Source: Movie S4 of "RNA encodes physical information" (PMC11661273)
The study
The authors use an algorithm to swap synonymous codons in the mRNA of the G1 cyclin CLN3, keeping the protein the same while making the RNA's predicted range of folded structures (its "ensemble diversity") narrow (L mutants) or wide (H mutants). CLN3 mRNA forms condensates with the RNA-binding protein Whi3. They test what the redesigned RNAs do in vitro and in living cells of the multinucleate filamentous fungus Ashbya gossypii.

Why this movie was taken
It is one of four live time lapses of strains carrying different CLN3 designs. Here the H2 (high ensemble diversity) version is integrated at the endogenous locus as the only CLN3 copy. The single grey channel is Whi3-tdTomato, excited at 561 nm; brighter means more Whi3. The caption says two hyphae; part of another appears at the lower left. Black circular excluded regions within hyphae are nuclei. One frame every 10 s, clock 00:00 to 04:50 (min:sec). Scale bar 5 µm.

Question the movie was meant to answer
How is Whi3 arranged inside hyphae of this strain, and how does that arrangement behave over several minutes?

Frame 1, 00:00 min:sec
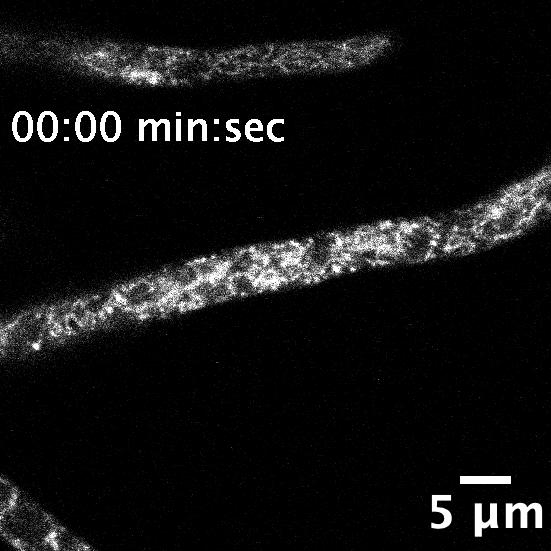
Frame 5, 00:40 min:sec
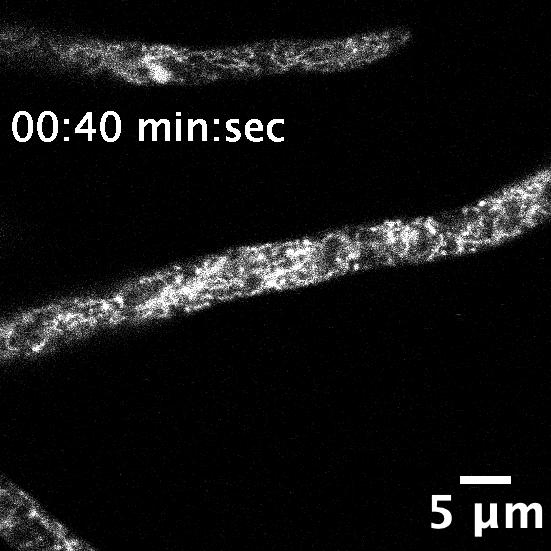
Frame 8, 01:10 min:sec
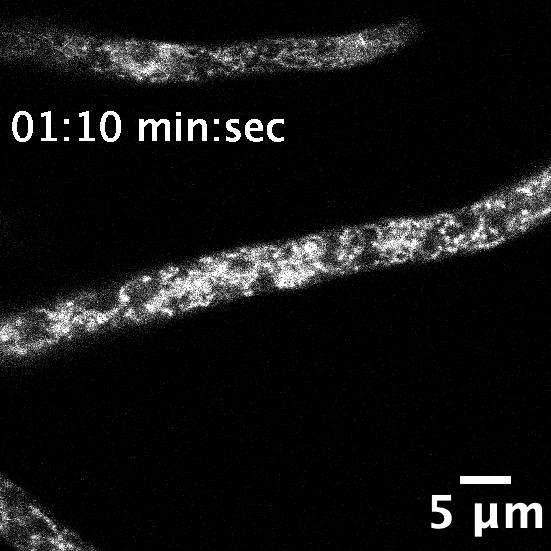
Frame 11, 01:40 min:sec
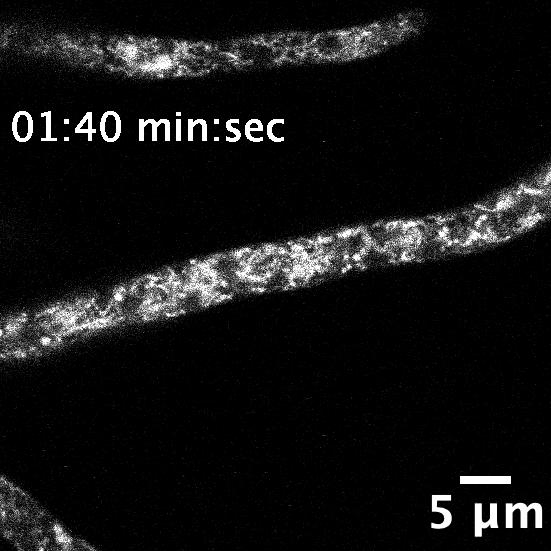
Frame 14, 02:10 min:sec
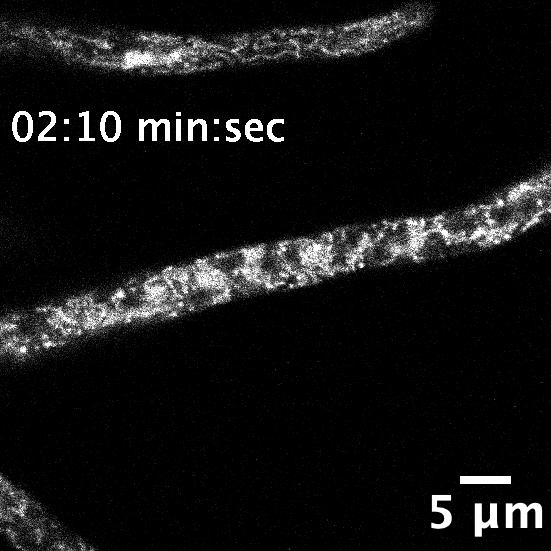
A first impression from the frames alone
The mesh may be cytosolic Whi3 squeezed between many organelles, not a Whi3 scaffold. Frames: Whi3-poor spaces come in a range of sizes, from under 1 µm to about 2 µm, and the strands between them reshape whenever the spaces move. Bright masses reverse to an even mesh within tens of seconds (02:10 to 02:40). Established knowledge: vacuoles, lipid droplets and mitochondria also exclude cytosolic proteins. Inference: beyond ER-bound Whi3 or an RNA network, a third possibility is dispersed or finely clustered Whi3 that fills the gaps. On that reading high ensemble diversity would correspond to weak large-scale condensation rather than an extended network, which reverses the material interpretation.

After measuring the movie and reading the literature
Fungal Whi3 mesh: scaffold or squeezed cytosol?
The Whi3 protein mesh is full of holes of mixed sizes and, in both hyphae of this strain that were measured, mostly rearranges within about half a minute, but with one colour and no organelle or inert-protein marker the movie cannot tell squeezed cytosol from protein on membranes or a remodelling network.

What is missing comes first. Whether the Whi3 mesh is cytosol between organelles or a scaffold needs an inert cytosolic protein, organelle markers or FRAP. None can be had from this single-channel movie, and none was found in the paper's text or supplement. Mechanism is therefore untested.

The description mostly holds. In the central hypha, Whi3-poor spaces run from about 0.5 to 2.2 µm, median 1.0 µm. In 2 of 2 H2 hyphae measured, the fine pattern decays quickly: correlation at 30 s is 0.29 and 0.21, and 0.53 and 0.50 if local shifts are allowed, with chance near 0.35. Part of the pattern may thus survive while moving. Two details fail. Between 02:10 and 02:40 one bright mass vanishes but two others grow, and total bright area rises slightly. And strand change was not clearly greater beside large holes.

I tested the squeezed-cytosol idea by simulation. Uniform cytosol with excluded spheres reproduces rims, ridges and, at 60-65% excluded volume, the intensity distribution. So the mesh's appearance does not by itself prove a scaffold. The main hypha also fits gap filling on a further test: its smoothest patches are bright. Against gap filling as the whole story, 3 of 5 hyphae or regions (H2 tip and two H1 regions) have more smooth areas at an intermediate level, below the strands, than any simulation; one H1 region and the main H2 hypha do not. The dim background of the one L2 hypha is less textured than H2 at matched noise, though it may include autofluorescence.

My best account, at about even odds, is mixed: cytosolic Whi3 shaped by organelles, plus Whi3 on reticular and perinuclear membranes. The membrane part is inference; the paper suspects ER for wild type and yeast Whi3 is reported to bind ER.

The paper describes H1 and H2 as often relatively static and rigid and its mesh time lapse is H1. All 3 H1 regions persist better than both H2 hyphae without shift correction, but one H1 region equals or nearly equals H2 once shifts are allowed. With one movie per strain, one focal plane and hypha-to-hypha variability, I do not claim a strain difference. Wild type also looks reticulate, which limits any link between mesh and ensemble diversity.

The alternative reading is a fair caution about inferring material state from shape. It is neither shown nor excluded.

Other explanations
A. Pure cytosol squeezed between organelles (the reader's reading), about 20%. FOR: hole sizes; reshaping; H2 central smooth patches bright; sphere exclusion of 60-65% of the volume gives skew 0.30-0.51 (H2 central 0.29) and fine/broad peak ratio about 1.3 (H2 1.21); simulated gaps give ridge peak/flank 1.67 (H2 1.69). AGAINST: skew is -0.4 to -0.7 at 30% exclusion and -0.07 to 0.09 at 50%, so very dense exclusion is needed; mid-level smooth areas in 3 of 5 regions; weaker texture in L2. All depends on an assumed geometry of spheres.
B. Cytoplasm-spanning, arrested RNA-Whi3 network (the authors' reading), about 25%. FOR: L strains differ at comparable CLN3 RNA (text); H1 mesh persists better in 3 of 3 regions (30 s shift-unadjusted 0.36, 0.58, 0.46, against 0.29 and 0.21 in H2); residual shift-allowed H2 correlation (0.43 and 0.39 at 120 s) may mean a partly preserved, moving pattern. AGAINST: rapid loss of the fine pattern in 2 of 2 H2 hyphae. Out-of-plane motion of a rigid net in a single slice could mimic that loss.
C. Noise, drift, compression or display artefact, under 5%: structure persists at 0.2-0.7 µm autocorrelation lags, mask area is steady.
D. H1-H2 speed difference is growth or hypha state, not sequence: open; one movie per strain, and H1 region 1 at 20 s (0.57 shift-allowed) matches H2 central (0.56).

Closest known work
Nearest: PMC11661273 (source, opened): same strains and mesh, read as arrested condensates, with ER suspected for WT. Left as new: a turnover measurement in 2 H2 hyphae and 3 H1 regions, and a test of the exclusion reading by simulation, which was inconclusive.
PMC9917509 (opened, passages): budding-yeast Whi3 mnemon binds ER membranes through an unknown tether. Same protein family; different organism and context.
PMC10667521 (opened, passages): Ashbya Whi3 condensates with RNA dynamically arrested; no mesh or organelle-exclusion test in the passages read.
PMC13537349 (opened, passages): CLN3 Whi3-site mutants, spherical condensates in vitro; no organelle question found in the passages.
PMC12262303 (not opened, search result only): ER tethering governs condensate diffusion in other cells.
That organelles exclude cytosolic proteins is established knowledge. Searches found no test of it for the Ashbya Whi3 mesh; the source's ref 27 on ER was not found in the index.

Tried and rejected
Rim brightness around holes as proof of membrane: rejected, since gap-filling simulation gives a larger overshoot (1.26-1.39) than data (H2 1.10, H1 1.15). Ridge peak/flank and top-hat ratio: no discrimination. Skew and fine/broad ratio: depend on assumed excluded volume. L1 background: unusable, dim condensates stay in the mask (lag-2 autocorrelation 0.108). Holes driving strand change: no clear effect. Pooled H1 mid-level fraction: split by region because it hid one region (36%) that does not exceed the simulations. Clean H1/H2 split in dynamics: weakened after splitting, as one H1 region is near H2.

